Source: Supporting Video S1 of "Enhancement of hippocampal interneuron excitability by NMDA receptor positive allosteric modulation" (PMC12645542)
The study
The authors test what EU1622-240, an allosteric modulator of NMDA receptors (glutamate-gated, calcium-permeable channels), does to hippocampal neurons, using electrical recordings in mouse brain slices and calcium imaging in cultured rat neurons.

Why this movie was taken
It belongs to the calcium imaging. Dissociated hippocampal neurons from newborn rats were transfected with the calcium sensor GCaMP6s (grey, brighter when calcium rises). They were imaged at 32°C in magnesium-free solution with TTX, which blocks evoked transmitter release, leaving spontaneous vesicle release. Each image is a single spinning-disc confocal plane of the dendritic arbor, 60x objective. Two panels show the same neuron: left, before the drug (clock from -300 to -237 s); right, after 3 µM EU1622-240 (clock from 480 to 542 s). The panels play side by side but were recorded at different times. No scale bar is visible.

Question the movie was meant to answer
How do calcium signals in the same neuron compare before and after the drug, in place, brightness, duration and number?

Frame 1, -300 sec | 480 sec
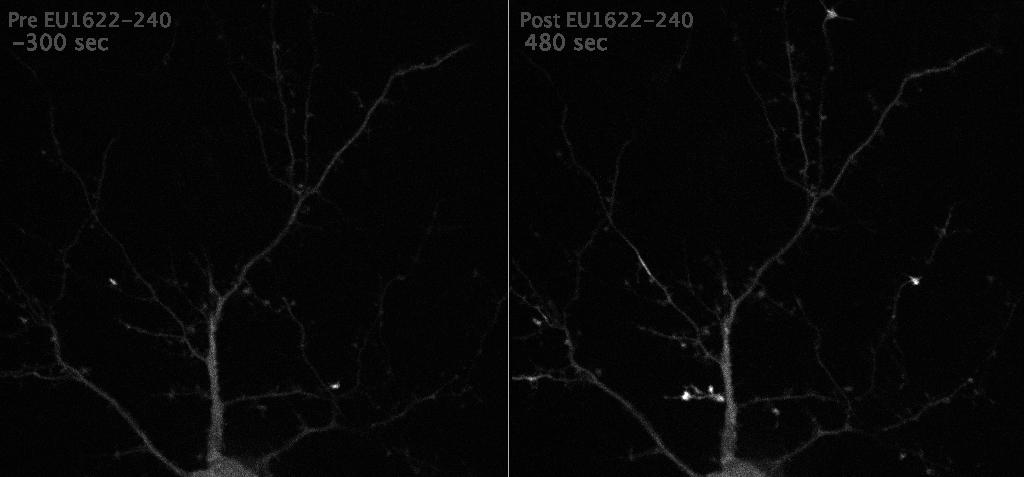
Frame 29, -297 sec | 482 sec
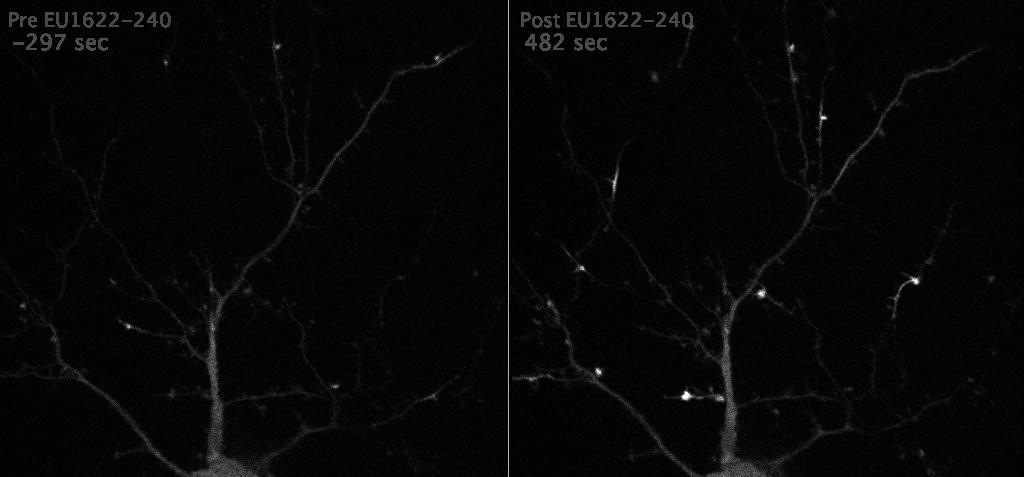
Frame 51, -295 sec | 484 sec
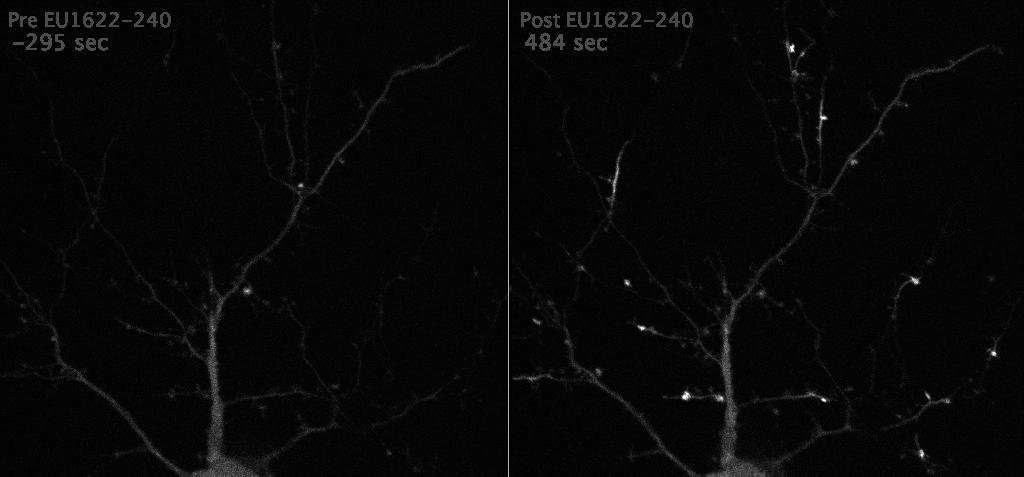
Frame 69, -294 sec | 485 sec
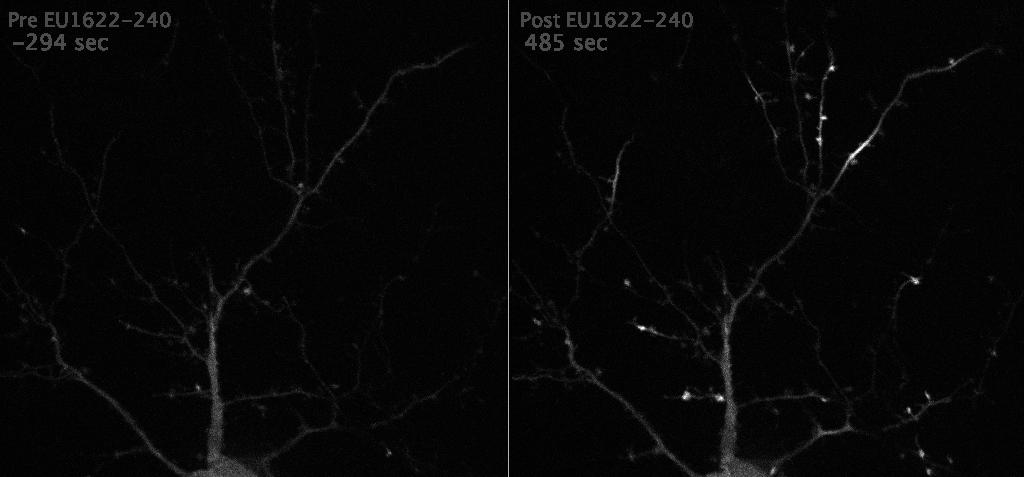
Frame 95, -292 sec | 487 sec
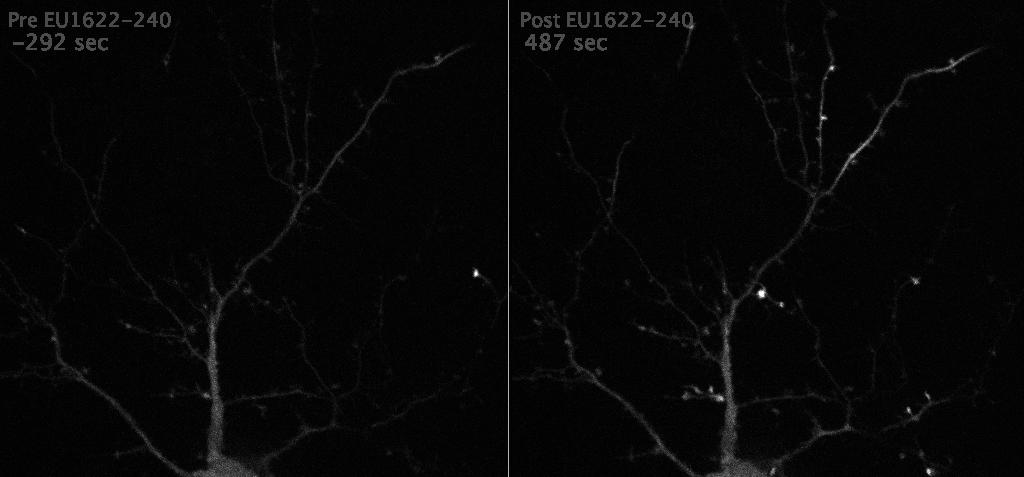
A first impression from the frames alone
Shaft-dominated calcium rises seem to gather near dendritic forks. Seen: strong shaft signals without an obvious leading spine recur just beyond the upper branch point (485, 493, 522, 526 and -258 s), beside the lower right fork (485, 509 and -281 s), and just above or below the left fork (482-487, 522-532 and about -264 s). Thin shafts away from forks also glow, so the pattern is not exclusive. Established knowledge: in other neurons, store-based calcium waves often start at branch points. Inference: forks may hold ER, shaft synapses or geometry that favours amplification, and the drug may raise entry enough to reveal it. The notes treated these sites separately.

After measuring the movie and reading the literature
Dendrite shaft calcium flashes ignore branch forks
In two cultured neurons, calcium flashes in dendrite shafts, some returning to the same spots, started no closer to branch forks than chance would give, and one apparent fork looks like two dendrites crossing.

The first reader saw that calcium rises in dendrite shafts, without an obvious leading spine, seemed to gather near three forks, and suggested that forks hold something that amplifies calcium. Synapse density, store depletion and ER labelling, which the mechanism needs, cannot be tested in these files. Position can.

The events exist at the stated times in both panels, and drift or repeated frames do not explain them. The relation to forks fails. On the upper right branch events peak 40 and 65 pixels past the fork and spread both ways. At the lower right they lie on a stretch about 28 pixels long between two junctions, where nothing can be far from a fork. The left 'fork' looks like a crossing: calcium carries straight on and is near noise level in the second neurite.

I then made the comparison the reader proposed. After the drug, 3 of 24 shaft onsets lie within 25 pixels of a fork, where 8.8 are expected; by unique site, 2 of 15 against 5.5. Changing thresholds, counting the crossing, or leaving out forks does not alter this. Planting half of 16 sites near forks is detected in 81% of runs. Before the drug there are only 9 events, showing no clustering. The second movie also shows none. One count leans the other way: 11 of 24 events fall 30-70 pixels from forks, 6.8 expected (P=0.050), but by site 6 of 15 against 4.2 (P=0.23), so repeats drive it. Raw brightness change is nearly flat near forks, and slightly highest beside forks before the drug. The impression probably arose because half of the arbor lies within 37 pixels of a fork.

What remains is simpler. Some shaft spots recur: 3 of 6 pre-drug sites return within 2 pixels after the drug (P=0.027), 3 do not, and 12 of 17 post-drug sites fired once. Events start over a short stretch and widen about nearly the same centre. In the second movie none passes the main threshold after NMDA receptor block, consistent with Figure 7 and the reply to referees. I infer synapses on the shaft, or spines seen end-on, enlarged by the drug. Stores downstream of the receptors are not excluded. In a similar assay store blockers did not change spine events, but shafts were not tested.

The paper measures spines; my searches found no discussion of forks or shaft events. With two neurons, one plane and hand-placed forks, this says only that the proposed fork pattern is not in these movies.

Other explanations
1. ER store amplification or geometry at forks (the first reader's idea): about 3%. For: highlighted sites sit tens of pixels from a junction; 30-70 px ring P=0.050 by event. Against: ring P=0.23 by site; no excess close to forks in either movie with adequate post-drug power; upper-branch onsets peak 40 and 65 px past the fork and spread both ways.
2. Store amplification downstream of NMDA receptors, anywhere on the shaft: about 20% as a contributor. For: wide, long events (one about 8 s half-decay); APV block does not exclude it. Against: no clear travelling wave found; the one candidate (left basal dendrite, 503-508 s) resolves into peaks at index 78 and 47 with a trough between and a separate rising side signal. Store blockers did not change spine events in PMC6541874; shafts were not tested there.
3. L-type calcium channel spikes: about 3%. The reply to referees says nimodipine was present; my search of the paper text did not find it.
4. Visual selection: half of the arbor lies within 37 px of a fork, so many events look fork-related by eye. Likely source of the impression (inference).
5. Display artefact: unlikely; no drift or repeated kept frames, limited saturation.

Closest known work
Nearest opened: PMC6541874 (passages). Same: cultured rat hippocampal neurons, GCaMP6f, TTX, zero magnesium, spontaneous NMDA receptor events; APV nearly abolishes them; ryanodine plus thapsigargin (with DNQX and nifedipine) did not change spine amplitude; amplitude weakly related to distance from soma, and to branch depth only in the wider field. Differs: spines only, well isolated from dendrite signals, no distance to nearest fork, no modulator. Left as new here: only a negative result on fork distance for shaft events in two neurons.
PMC9371948 (opened, passages): same kind of spine assay with patient antibodies; no shaft or fork passage returned.
PMC9640570 (abstract only): calcium hot spots in interneuron dendrites in vivo; different cell and state.
PMC3143187 (abstract only): larger GABA-A currents at apical branch points; a different branch-point effect.
That store waves can start at branch points is background knowledge; searches did not retrieve a primary paper.

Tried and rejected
Automatic skeleton forks were dominated by spines and crossings, so I traced by hand. Varying width and side-signal cut-offs, collapsing repeats, counting the crossing as a fork, leaving out forks and testing distance rings gave no clustering that survives by site. Other (mostly spine-like) post-drug onsets are in excess within 15 px of forks (39% against 24%, p<0.001 by independent shuffling), but repeats at busy sites are not independent; median and circular-shift tests are not significant (p=0.18-0.33) and it is absent pre-drug (27% against 24%, p=0.40). This is not a shaft result and was not pursued. A possible wave toward a junction resolved into two sites. Limits: one observer placed forks, two neurons, 206 px of arbor with no link to a fork left out, synapse density not matched, S2 drug section densely active.

